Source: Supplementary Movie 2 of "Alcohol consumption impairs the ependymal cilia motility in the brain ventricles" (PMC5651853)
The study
The authors film motile cilia on the ependymal cells lining the ventricles in freshly cut rodent brain slices, describe how these cilia beat, and test whether ethanol affects the beating.

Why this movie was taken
It is part of the basic description of cilia in the lateral ventricle, without ethanol. The tissue is a thin sagittal slice of wild-type C57BL/6 mouse brain, kept in medium at 37 °C. Imaging is differential interference contrast (DIC) with a 60x oil objective; there is no fluorescent marker, so grey levels are optical contrast only. Single panel; the printed "Type II" is the authors' name for one category of ependymal cilia. Stated capture rate is 200 frames per second (5 ms per frame), so the 200 frames should cover about 1 s. The printed clock runs from 00:00 to 03:19, which fits one count per frame and, read as minutes and seconds, does not agree with that rate. No scale bar is visible in the two frames seen.

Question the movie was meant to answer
How do the cilia at this site in the lateral ventricle move, in beating frequency and in beating angle?

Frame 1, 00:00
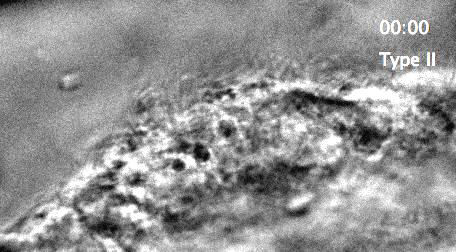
The ependyma, a single layer of multiciliated cells, lines the lateral ventricle here and separates brain tissue from cerebrospinal fluid, replaced in this slice by medium. Each such cell is known to carry a tuft of motile cilia on its apical face. In each cilium, dynein motors burn ATP to slide the microtubule doublets of a 9+2 axoneme past one another, and anchorage at the basal body and links between doublets turn that sliding into bending. A fast effective stroke and a slower recovery stroke, aligned across cells by planar polarity, push fluid along the wall. Rodent ependymal cilia typically beat at tens of hertz near body temperature, so 5 ms sampling should catch several positions per cycle. The recording asks how often, and through what angle, these "Type II" cilia swing, without ethanol.

In this frame the wall is a convex, granular ridge of tissue with its apical border facing the open ventricle. Fine, faint processes fringe the crest and the sloping flank, where one bundle leans low along the surface; these are probably cilia caught at one instant. The dark round bodies inside the tissue may be vesicles or droplets. A small particle, perhaps debris or a detached cell fragment, lies in the lumen and could report flow. One frame cannot show beating, so frequency and angle remain open.

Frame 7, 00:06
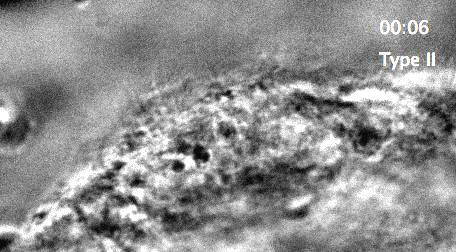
The ependymal cilia are beating. The fringe on the apical border takes a new shape at almost every count, while the dark bodies inside the tissue hold their places, so the motion belongs to the cilia rather than to a shifting slice. On the sloping flank, the bundle that leaned low along the wall at 00:00 stands steeper by 00:02 and at 00:03 reaches out into the lumen as a curved sheaf; one count later it can no longer be picked out. Dynein-driven bending probably carries it through part of a stroke. If each count is 5 ms, such large changes within 10–15 ms fit beating at tens of hertz, but no clear full cycle emerges, so frequency and angle remain unmeasured.

The lumen fluid is moving too: the small particle leaves its place within one count, and a larger rounded body enters by 00:06. Ciliary pumping may drive this, but bodies crossing the focal plane cannot be tracked well enough to give flow direction.

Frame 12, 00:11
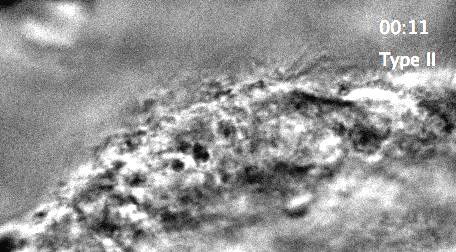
The cilia keep beating, and the moving fluid now shows a direction, which corrects my earlier view that none could be read. The large rounded body travels continuously for five counts, mostly parallel to the flank toward the crest while drifting away from the wall. Its steps shorten as it blurs, so it is probably slowing as it leaves the faster layer near the cilia, or moving out of the focal plane.

On the flank, a bundle stands out from the apical border at 00:09, and by 00:10 the fringe there curves low over the cells. If this is the bundle seen extended at 00:03, six counts, or about 30 ms at 5 ms each, would mean roughly 33 Hz, but one uncertain recurrence is weak evidence. At the crest, nearly straight cilia extend obliquely at 00:11, tips pointing the way the body travels. That fits an effective stroke driving this flow, though bulk flow from elsewhere could also carry the body.

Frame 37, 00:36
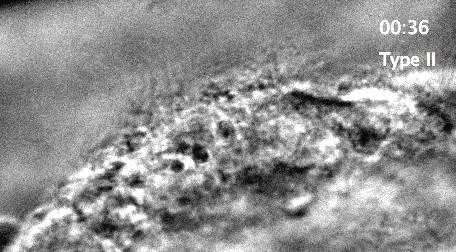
The ependymal cilia keep cycling through different postures with no sign of slowing, while the cell bodies beneath stay anchored. At the crest, the oblique cilia of 00:11 give way to a low fringe at 00:15, lean obliquely again at 00:17, look fainter at 00:19, and stand long and oblique at 00:22; oblique cilia recur by 00:28 and steep ones at 00:36. On the flank, fine cilia stand away from the apical border at 00:19, lie in long streaks low along the wall at 00:28, and stand out again at 00:36. This fits repeated dynein-driven bending through a wide arc, though blurred tips prevent measuring the angle here.

Oblique crest cilia therefore return several times within the 17 counts from 00:11 to 00:28, about every five or six counts (33–40 Hz at 5 ms each). Neighbouring cilia share the crest, so this remains an estimate.

Several bodies cross the lumen by 00:19. A blurred one sweeps along the flank from 00:12 and is past the crest by 00:15. Another, seen at the top of the lumen at 00:16, passes the crest and sinks back toward the wall on its far side by 00:19, so the flow seems to bend around the convex ridge. Later, few tracers remain, so weaker flow cannot be inferred.

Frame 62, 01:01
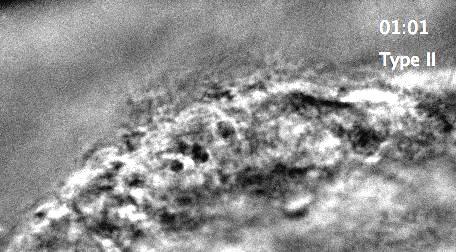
The ependymal cilia are still beating, with no sign of tiring. At the crest, a low fringe at 00:44 becomes straight, oblique cilia at 00:48, then finer, steeper processes at 00:57 and 01:01. On the flank, a faint arc of cilia reaches away from the wall at 00:44, and fine processes extend into the lumen at 00:57; by 01:01 a compact, curved bundle lies close to the apical border. Such strong curvature near the cells may be a recovery stroke, which in motile cilia typically stays low to reduce drag, but the stroke phase is a guess.

Oblique crest cilia recur after 20 counts (00:28 to 00:48), not 17 as before, so the estimate of about 35 Hz looks less secure; neighbouring cilia out of phase could also mislead.

Bodies appear in the lumen at 00:40 and 00:48 and are soon gone, so fluid is still moving. A rounded body at the foot of the flank, present until 00:57, has left by 01:01, perhaps displaced by flow.

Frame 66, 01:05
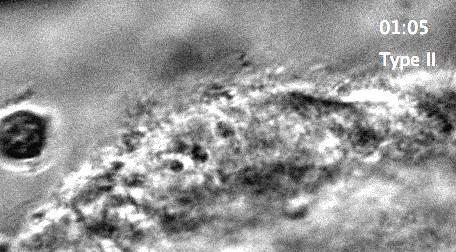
Fluid is sweeping quickly along the ependyma, and its speed makes me doubt that the cilia alone drive it. An out-of-focus body appears beside the lower flank at 01:03, passes the upper flank at 01:04 and is nearing the crest at 01:05, following the earlier flow direction and covering roughly twice its own width per count. If it is cell-sized, 5 ms steps imply millimetres per second, far above the tens of micrometres per second measured beside beating ependymal cilia in rat explants (PMC10442439). I therefore give less weight to my earlier link between crest stroke and flow: bulk movement of medium may carry these bodies, or counts may be longer than 5 ms, which would undermine the 35 Hz estimate.

A second, sharply focused body with a granular interior, probably a detached cell, enters beside the flank at 01:05.

The cilia keep beating. The curved flank bundle loosens at 01:02 and is lost by 01:03, while crest cilia change from fine, steep processes to a lower, oblique fringe by 01:05.

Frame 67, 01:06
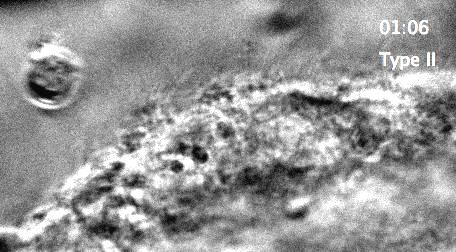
A probably detached cell is being carried past the ependyma, moving slightly more than its own diameter in this single count, toward the crest and away from the flank. Its dark, granular interior now looks paler with a dark crescent at one edge, so it has probably tumbled or shifted in focus. A small fragment beside it keeps pace, perhaps attached. The blurred body near the crest appears to have moved on too, in broadly the same direction. Two bodies swept along at different distances from the wall favour broad movement of the medium over a thin cilia-driven layer, though ciliary pumping may contribute.

The cell's outline stays fairly sharp despite this jump, so the exposure must be much shorter than the interval between counts; this does not settle whether a count is 5 ms.

The droplets inside the tissue stay put, while the crest fringe changes from low and oblique to fainter, finer processes, consistent with continued beating.

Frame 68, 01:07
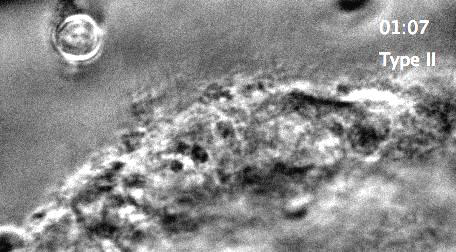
The medium keeps carrying loose cells past the ependyma, but it does not move as one block. The detached cell advances about one diameter, slightly less than in the last count, still heading away from the flank. If the dark body beyond the crest is the one seen at 01:06, it has gone roughly half as far again, more nearly along the wall although it lies closer to it. That weakens my last argument against a cilia-driven layer: flow could be faster near beating cilia, though bulk flow speeding up around the convex crest, or differences in depth, would do the same.

The cell's dark crescent gives way to an evenly bright rim, so it has probably turned or changed focus. Another rounded edge appears at the foot of the flank, perhaps a further cell arriving.

On the upper flank, a ciliary tuft reaches farther into the lumen while the droplets below stay still, so beating continues.

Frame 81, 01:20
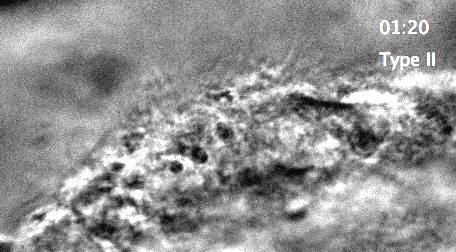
The ependymal cilia keep beating while the medium goes on carrying loose bodies past them. The detached cell is leaving the top of the view by 01:09, having covered little more than a diameter in two counts, so it has slowed as it gets farther from the wall. A sharp-edged body beyond the crest turns back toward the wall on its far side from 01:08 and leaves by 01:11, so the flow probably bends around the convex crest. Blurred bodies then sweep along the flank at 01:12–01:14 and again at 01:19–01:20, each moving about two cell diameters per count. The rounded body at the foot of the flank was not a cell sweeping in, as I suggested: it comes and goes there through this stretch, so it was probably lightly stuck or in slow fluid.

Crest cilia extend obliquely at 01:14 and again, longer and straighter, at 01:20. On the upper flank, cilia lie as a low streak at 01:12 and again at 01:18. Both returns take six counts, matching the early estimate (about 33 Hz at 5 ms per count). On the lower flank, long cilia lie along the wall at 01:14, give way to shorter processes at 01:16, and lie low again by 01:18 and 01:20; that four-count return does not match, so neighbouring tufts may be out of phase and the frequency stays provisional.

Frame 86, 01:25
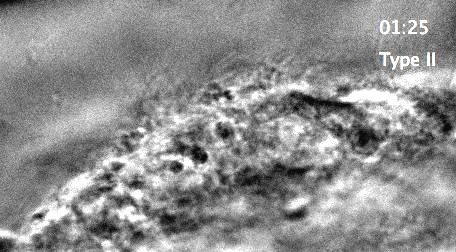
The ependymal cilia keep beating, and a single count can carry a tuft through much of its swing. On the flank, a cilium or thin bundle curves low along the wall toward the crest at 01:20, a short tuft stands more steeply there at 01:21, and by 01:22 only a low border remains. If these are the same cilia, dynein drives them through a large part of a stroke between samples, so the true angular limits may fall between counts.

Crest cilia, long and straight at 01:20, give way to a lower fringe at 01:22, stand fine and steep again at 01:24, then lean lower by 01:25. A four-count return would be about 50 Hz at 5 ms, faster than the six-count crest estimate of 33 Hz, so I trust neither value yet.

Medium still moves: the blurred shadow leaves the upper flank by 01:21, and another out-of-focus body, or its shadow, appears beside the lower flank at 01:25.

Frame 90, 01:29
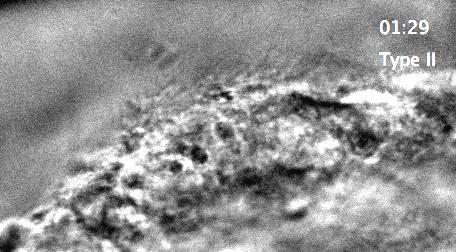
The medium is still streaming past the ependyma, and one passage can now be followed over several counts. The out-of-focus body beside the lower flank at 01:25 is probably the one off the upper flank at 01:26, near the crest at 01:27 and beyond it at 01:28. It covers more than its own width per count and slows only slightly as it leaves the wall. That favours broad movement of the medium over a thin cilia-driven layer, though its depth is unknown. By 01:29 another shadow and a few small fragments have arrived.

The ciliated cells keep beating. A flank tuft reaches into the lumen at 01:26, is shorter at 01:27, trails a fine streak along the wall at 01:28 and protrudes compactly at 01:29; crest cilia go from oblique to a low fringe. With postures changing this much per count, sampling may be too sparse for frequency by eye.

The rounded body at the foot of the flank reappears at 01:29, so it may be a tethered cell swaying, or a new arrival.

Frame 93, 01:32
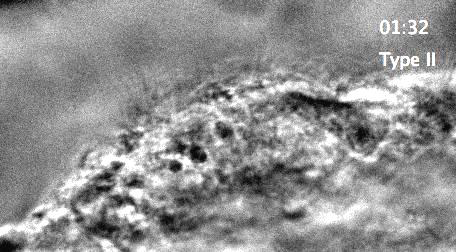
The medium streams past the ependyma at different speeds in different places, while the cilia keep beating. A small fragment above the upper flank at 01:30 advances about twice its own width toward the crest by 01:31, then is lost; that is only about a quarter of what the blurred body followed earlier covered in one count. It may lie in a slower layer or at another depth. Soft shading also shifts beneath the ependyma although the cell outlines and droplets there hold still. Out-of-focus bodies are probably drifting above or below the slice, which, if so, favours bulk flow over ciliary pumping alone.

On the lower flank, the compact tuft of 01:29 becomes a long curved bundle arched low over the wall at 01:31, and a shorter, tightly bent hook by 01:32. Fine processes on the upper flank meanwhile stand steeper, as crest cilia, raised obliquely at 01:31, flatten to a low fringe. These neighbouring groups are therefore probably at different stroke phases.

The rounded body at the foot of the flank slips mostly out of view again, which favours tethering over a new arrival.

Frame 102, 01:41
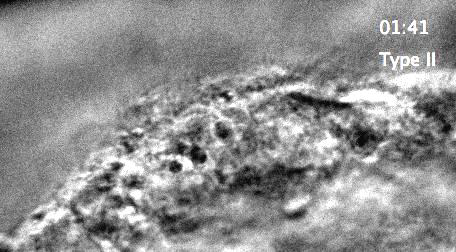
The ependymal cilia keep beating, and one tuft on the upper flank now gives the clearest sign of rhythm so far. Its fine cilia stand steep at 01:32, lie low along the wall toward the crest at 01:35, splay into the lumen as a fan at 01:38, and lie low again by 01:41. Both the steep and the low posture thus recur after six counts, with the opposite posture halfway between, and the low streak has returned every five or six counts since 01:12. That supports about 33–35 Hz if a count is 5 ms and argues against a three-count cycle.

The tuft's dynein-driven bending carries it from roughly perpendicular to the wall, or slightly past that on the side away from the crest, to nearly parallel with the wall. Its visible axis turns by about 95–105° as projected in the image. The blurred tips and a beat plane that may tilt out of focus make this an approximate value.

Crest cilia extend obliquely at 01:38 and lie as a compact low fringe by 01:41. No large body crosses the lumen in this stretch, so beating does not depend on debris sweeping past. The rounded body at the foot of the flank shows again at 01:36, then slips away, consistent with a tethered cell swaying.

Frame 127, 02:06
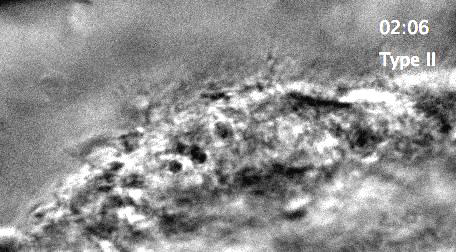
The ependymal cilia keep beating, and a loose body is now caught among them. A compact dark projection stands off the lower-flank cells at 01:49 and resolves into a small round body beside them by 01:55–01:56. It is probably the one off the upper flank at 01:58, which moves against the upper tuft over the next few counts and stays there through 02:06. Ciliated cells thus seem to hold it while the medium carries other bodies past.

The lower-flank tuft does not follow the rhythm of the upper flank. From 01:57 to 02:06 its cilia arch low over the same spot in nearly every count, only swaying and changing their reach. The bundle therefore stays bent for at least nine counts (45 ms at 5 ms each) instead of returning every four, perhaps because the passing body disturbed it or because it beats with little amplitude in this plane. Up to 01:52 the upper-flank tuft still lies low about every six counts, so a frequency near 33–35 Hz holds for that tuft but should not be extended to all.

Crest cilia reach steeply into the lumen at 01:54, and a fine, nearly upright process stands there at 02:06. The body at the foot of the flank comes and goes, consistent with tethering.

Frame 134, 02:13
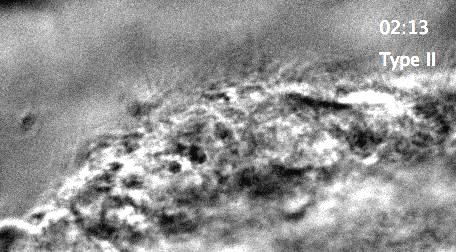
The ependymal cilia keep beating, with the tufts out of step. At the crest, the fine upright process of 02:06 gives way to a spray of fine, steep cilia at 02:11, then to cilia leaning obliquely along the wall by 02:13. Cilia on the upper flank splay as a fan around the trapped body at 02:13. On the lower flank, the arch seen at 02:06 is still there at 02:07, 02:10 and 02:13. Its reach varies from count to count, but it does not disappear, so this bundle is being held bent, not completing a wide stroke like its neighbour.

The small body on the upper flank stays near the same spot through 02:13 as a pale cap above a dark base, so it is probably caught among the cilia and rocked by them. The regular low streak of this tuft is now hard to follow; the body may hide the cilia, load them, or both. Farther out, a small pale body moves several of its own widths from 02:07 to 02:08, toward the crest and away from the wall; another enters by 02:13. Medium therefore still streams past while the wall-associated body is held back. The rounded body at the foot of the flank shows more fully, again consistent with tethering.

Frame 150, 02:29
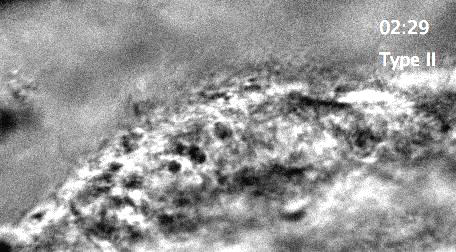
The ependymal cilia keep beating, and the lower-flank bundle leaves the bent posture it has held since 01:57. Its cilia still arch over the wall at 02:13 and through 02:16–02:17, are drawn in against the cells by 02:18, show only as a thin streak along the wall at 02:21, arch again briefly around 02:25–02:26 and are mostly withdrawn by 02:29. A sustained bend of roughly twenty counts followed by brief reappearances is not a regular five-count beat, so no frequency can be taken from this tuft. Debris that moved past it earlier may have disturbed it, but the frames do not show the cause.

Crest cilia go from fine and steep at 02:16 to a compact, low fringe at 02:21, rise again by 02:24, and lie low at 02:29. On the upper flank, the pale cap and dark base of the trapped body persist, and the cap moves slowly away from the wall, so the body is probably working loose from the cilia. Medium still carries other loose material: a pale body passes at 02:21, and a large blurred one with fragments arrives by 02:29.

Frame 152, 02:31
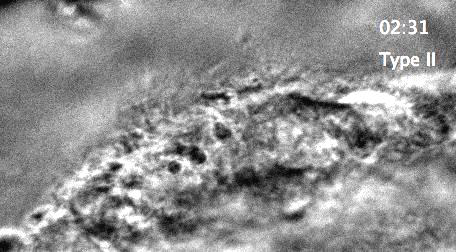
The lower-flank cilia bow out again after a short withdrawal, but this does not establish a rhythm. They are mostly drawn in at 02:29 and 02:30, then by 02:31 form a modest arch close to the wall. The bundle stayed arched for many counts before 02:18, so this return cannot be counted as one beat in a five-count series. Meanwhile the crest cilia rise from a low fringe at 02:29 to fine, straight processes leaning obliquely into the lumen by 02:31.

On the upper flank, the trapped body's pale cap is now faint and farther from the cells than at 02:13, while a broad, granular fringe shows beneath it. The body is probably lifting off and uncovering the ciliary tuft it sat on; the dark patch left at the surface may be the tuft's own base, since a fainter one lay there before the body arrived.

The large blurred body advances about one and a half cell diameters by 02:30 and about one by 02:31, as its path turns away from the wall. It therefore slows with distance from the wall or with a change in depth, so it cannot decide between cilia-driven and bulk flow.

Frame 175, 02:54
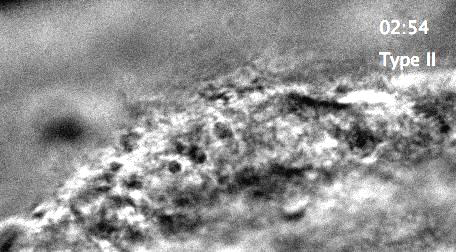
The ependymal cilia keep beating, and the upper-flank tuft shows its regular rhythm again now that the trapped body has gone. Its cilia lie in a low streak toward the crest at 02:36, 02:42, 02:48 and 02:54, six counts apart each time, and stand as a steep fan in between, as at 02:39 and 02:46. That is about 33–35 Hz at 5 ms per count, the same as before the body arrived, so carrying it did not leave the tuft lastingly slower. The fans at 02:39 and 02:46 are seven counts apart only because a fan lasts more than one count.

The lower-flank tuft remains different. A low arch is present in most counts from 02:31 to about 02:40, is faint at 02:42 and is gone by 02:46, so its cilia again stay bent for many counts and give no frequency. Crest cilia reach obliquely at 02:39, then lie along the wall at 02:46.

Loose bodies, probably detached cells, come in bursts: one enters the lumen at 02:39 and leaves away from the wall by 02:41, and a strongly defocused one lies off the flank at 02:54. Their intermittence alongside persistent beating probably reflects debris supply, and says little about pumping strength.

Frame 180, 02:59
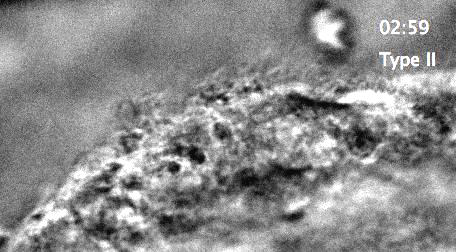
The ependymal cilia carry the upper-flank tuft through a swing. Its cilia lie low along the wall at 02:54, reach steeply into the lumen at 02:55, splay at 02:56, curve at 02:57, draw in close to the cells by 02:58 and bow out as a short loop at 02:59. The long low streak of 02:54 has not clearly returned by then, so the drawn-in cilia of 02:58 are probably part of the way back and do not mark a four-count cycle. On the lower flank, fine processes stand out at 02:55 and 02:56, are drawn in by 02:58 and arch low at 02:59.

The medium carries the defocused body quickly along the upper flank until 02:56, almost two cell diameters per count. It then crosses beyond the crest at about half that speed, coming into focus from 02:57; its evenly spaced positions make this almost certainly the same body. By 02:59 it is heading back toward the wall, as bodies beyond the crest did at 00:17–00:19 and 01:08–01:11. Flow therefore bends around the convex crest repeatedly. Whether cilia or bulk streaming sets that path remains unresolved.

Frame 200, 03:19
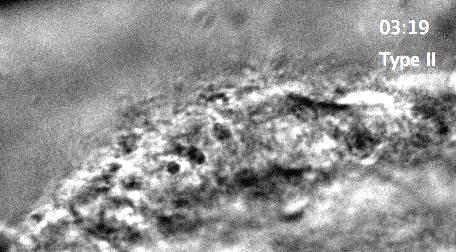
The ependymal cilia are still beating as the record ends, with no sign of tiring. At the crest, fine cilia stand steeply at 03:02 and 03:06, lie low at 03:09, lean obliquely at 03:12 and rise again by 03:16 and 03:19. On the upper flank, the tuft keeps returning to its low streak about every five or six counts, near 34 Hz at 5 ms per count, essentially the frequency it had in the first half of the record. Dynein therefore keeps driving it between nearly upright and nearly flat. The dark patch beneath it keeps returning to one place, consistent with a dense tuft base.

On the lower flank, a faint low arch is present at 03:02, a fine process reaches farther into the lumen at 03:09, a clear arch bends over the wall at 03:13 and 03:14, and only short, hazy processes remain by 03:19. This tuft still gives no steady rhythm.

A probably detached cell beside the lower flank at 03:06 is likely the one off the upper flank at 03:09, and fainter and farther out by 03:12. It covers more than its own width per count at first, then slows to about half that speed away from the wall. Medium still streams toward the crest, and the relative contributions of cilia and bulk flow remain unresolved.

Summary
Ependymal cells line the ventricle and carry tufts of motile cilia, whose dynein motors are known to slide axonemal microtubules and so bend each cilium. In rodents this helps move cerebrospinal fluid along the wall. Here the cilia beat from 00:00 to 03:19 without visible tiring. The upper-flank tuft alternated between standing steeply into the lumen and lying low over the cells, as from 01:32 to 01:41 and 02:36 to 02:54. The lower-flank tuft behaved differently: it moved irregularly and stayed arched in nearly every count from 01:57 to about 02:16. Crest cilia rose and fell throughout. Droplets inside the tissue kept their arrangement and drifted only slightly, so the rapid changes belong to the cilia.

Medium meanwhile carried loose bodies toward the crest and away from the flank (00:06–00:11, 01:03–01:09, 01:25–01:29, 03:06–03:12), sometimes faster than their own width per count. Beyond the crest, bodies repeatedly curved back toward the wall (00:17–00:19, 01:08–01:11, 02:58–03:01), so flow bends around the ridge. One small body was caught on the upper-flank cilia from about 01:58 and lifted off by about 02:33. Whether cilia or bulk flow drove the transport remains unresolved.

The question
For one tuft the movie answers both parts. On the upper flank, similar postures recurred every 5.6 counts on average, with a second harmonic at half that interval. At 5 ms per count this is about 35 Hz (35–36 Hz up to 01:57, about 34 Hz after 02:34). The rhythm could not be resolved while the trapped body sat there. The printed clock does not confirm the 5 ms interval, but the value is close to the 36 Hz measured in rat ependyma at 37 °C (PMC3555703). No steady frequency emerged for the lower flank, and crest beating could not be separated from a slight sway of the whole tissue at 22–26 Hz, so 35 Hz should not be extended to every tuft.

The upper tuft's visible axis turned from about perpendicular to the wall, or slightly beyond, to nearly parallel with it: roughly 85–105° in projection. Blurred tips and an unknown beat plane make this approximate; the true angle may be larger.

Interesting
First, neighbouring tufts behaved differently: one kept a regular beat while the next stayed bent for about twenty counts (01:57–02:16). A body passing the lower tuft just before may have disturbed it, it may beat in another plane, or the cells may time their beats independently. I am confident of the difference, not of the cause. Filming the same tufts with and without debris, with phase measured along the wall, would test it.

Second, loose bodies moved at very different speeds. Blurred ones mostly covered about one and a half to two cell diameters per count and sharply focused ones about 0.3 to 1.3 (01:03–01:08, 01:30, 02:54–03:01). Different depths, bulk streaming or cilia-driven flow could explain this. I am confident of the differences, not the cause. Tracking beads in three dimensions before and after arresting the cilia, with perfusion stopped, would separate these.

Third, round dark bodies persist within or just beneath the ependyma (00:00–03:19). They could be lipid droplets, which build up in mouse ependymal cells with age or loss of MARCKS (PMC4568964), or vacuoles from slicing damage. Their persistence is clear; their identity is a guess. A neutral-lipid stain with an ependymal marker and a viability dye would test it.

